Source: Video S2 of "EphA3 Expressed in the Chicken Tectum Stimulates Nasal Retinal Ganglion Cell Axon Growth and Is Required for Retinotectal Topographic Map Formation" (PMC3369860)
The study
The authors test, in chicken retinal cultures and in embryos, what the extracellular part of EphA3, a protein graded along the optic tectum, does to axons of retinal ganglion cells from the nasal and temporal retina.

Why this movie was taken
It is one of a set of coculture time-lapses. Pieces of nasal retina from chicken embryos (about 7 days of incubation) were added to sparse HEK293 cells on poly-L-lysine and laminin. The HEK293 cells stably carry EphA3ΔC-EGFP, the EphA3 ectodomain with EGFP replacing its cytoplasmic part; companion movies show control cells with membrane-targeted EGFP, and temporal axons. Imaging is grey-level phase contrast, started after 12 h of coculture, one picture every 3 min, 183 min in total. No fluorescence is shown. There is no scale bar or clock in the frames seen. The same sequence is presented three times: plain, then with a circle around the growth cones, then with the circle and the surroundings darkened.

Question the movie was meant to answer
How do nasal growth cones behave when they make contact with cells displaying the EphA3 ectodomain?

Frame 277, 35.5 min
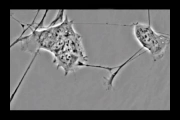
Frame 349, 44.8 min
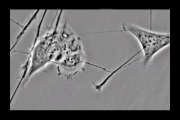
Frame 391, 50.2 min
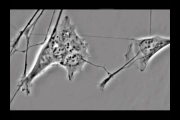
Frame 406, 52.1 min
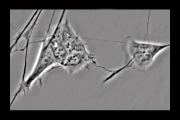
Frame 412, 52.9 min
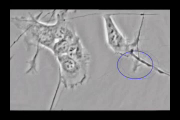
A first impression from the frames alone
A dark line along the HEK edge may be the missing axon link between the notch and the emerging process. Seen: late in each run a thin dark line lies just outside the bright edge of the notch and runs toward the corner where the new forked process appears. At frame 391 the arch is still nearly clean. Inference: the followed shaft may have left the HEK cell at the notch and be running along its free margin, so the forked process would be its growth cone. The notes treated this link as wholly hidden. If correct, the nasal growth cone went beneath or over one HEK cell and then tracked the border of the next, which differs from plain growth across both. The main alternatives are a phase-contrast fringe, a thin HEK veil edge or a retraction fibre.

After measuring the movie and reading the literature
Axon tip may skirt a neighbouring cell's edge
In the last few pictures of one movie a real, short dark strand lies along the outer edge of a cell where a followed nerve fibre could come out; the authors' own figure already marks that strand as the fibre's tip, but it stops short of the small forked process it was proposed to join.

The followed nasal axon enters the lower HEK cell from the right and is lost from view over or under it. The first reader asked whether a dark line on the neighbouring cell's concave edge is the missing stretch leading to a small forked process.

The link to the fork did not hold up. In 0 of 3 late frames does the line reach it: at frame 406 the pixels between them are at background (-9 to +14 grey levels), and the fork appears while the line is still confined to the notch. A bump on the bright rim moves along the arch at 382-391, but HEK ruffling could do that. The replays are the same footage with a held last picture, so this is one event in one movie. A search for long edge-parallel dark runs caught the line in only 1 of 4 late frames, and only at the loosest cut; elsewhere it found such runs in 8 of 133 frames, on a margin beside other axons. The line is therefore short, and not unique.

The short line is real. The zone outside the rim is 12-20 grey levels below background while the arch is clean (frames 364-379), but 116, 97 and 77 below at frames 400, 403 and 406, as dark as parts of the incoming shaft. An optical fringe would follow the whole rim and be there earlier.

The paper's figure settles who saw it first. Fig. 4D, bottom row, panel 4 is the end of this sequence, sharper than the movie, and its arrow points at this strand. The crop cuts off the fork. The following panel resembles frames 304-307, so the two seem reversed. The text says only that axons elongate over or grow along the cells.

I judge the strand slightly more likely than not to be the emerging axon or its tip (about 0.55). A HEK spike or web edge is the main rival (about 0.4), because similar dark spikes sprout from the same cells. Continuity with the fork is about 0.25. Axon identity, over or under, and any role of EphA3 are untested. In control Video S1 one unmarked axon also seems to run down the rim of a HEK cluster without EphA3 (by eye only), which speaks against an EphA3-specific effect.

Nearest known work is the source paper itself. Edge following on ridges and growth on cells are familiar. What remains is a caution that rim and surface were not separated in the passages read.

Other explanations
1. HEK filopodium, retraction fibre or thin web edge at the notch (about 0.4). For: the same cluster throws out similarly dark spikes at the same time (frames 388-403, about x=70, y=75); 3.8% of clean outer-edge samples in run 1 are darker than -60 (includes axons crossing edges); the printed picture shows a small spike rising from the strand; the dark part is short. Against: it lies parallel to the rim and where the shaft would be expected to emerge.
2. Phase-contrast or sharpening fringe (about 0.05). For: dark shade-off is present on all rims, and spacing from the rim is fairly constant (3-5 px), which was one of the first reader's refutation criteria. Against: shade-off on this arch is only -10 to -20, the median over run 1 edges is -8.9, and the line is 4-6 times deeper on part of the rim only and present in the sharper Fig. 4D.
3. Fork is the growth cone, joined to the strand through a stretch hidden at the HEK edge (about 0.25). For: the circle ends on the fork; a halo bump moves from s=12 to 14.5 at 382-391 in run 1, repeated in the replay of the same footage. Against: bump lost by 394; HEK ruffling would do it; gap at background.
4. Fork is a separate HEK filopodium or retraction fibre (about 0.6): small, sudden. This and 3 concern the fork, not the strand.

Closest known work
Nearest: PMC3369860, the source (opened: passages, Fig. 4, Fig. 5, Fig. S1): the same strand in the same picture, arrowed as the nasal growth cone. Left as new: only the remark that it lies along the rim, and the unproven link to the fork. PMC7076157 (opened, passages): review; olfactory neurites leave the surface to grow on top of ensheathing cells and stay attached to moving cells; no HEK cells, no EphA3. PMC3765352 (opened, passages): hippocampal neurites grow along ridges of 300-600 nm and seldom climb within an hour; same edge-following idea, inert ridges. PMC5517148 (opened, passages): naive nasal retinal axons stop at a printed EphA3-Fc field (92.6%); same ligand, opposite response, no cells. Searches in checks gave no paper on retinal growth cones following HEK borders; they cover titles and abstracts only, so older closed literature is untested.

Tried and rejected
The first edge tracing jumped to the upper cell edge at 391-403 and was replaced by the ridge follower of a check. In run 2 the drawn circle adds dark pixels on the arch, so run 1 carries the measurements. Frame-blend tests did not recover true picture boundaries, so no speed is given and listed minutes are not trusted (one 183-min sequence is spread over three replays with holds). The moving bump was not accepted as a growth cone. Grey-level tracing of the control axon in S1 failed. The automatic edge-parallel search found the notch line in 1 of 4 late frames at its loosest cut and is reported as evidence against a long line.

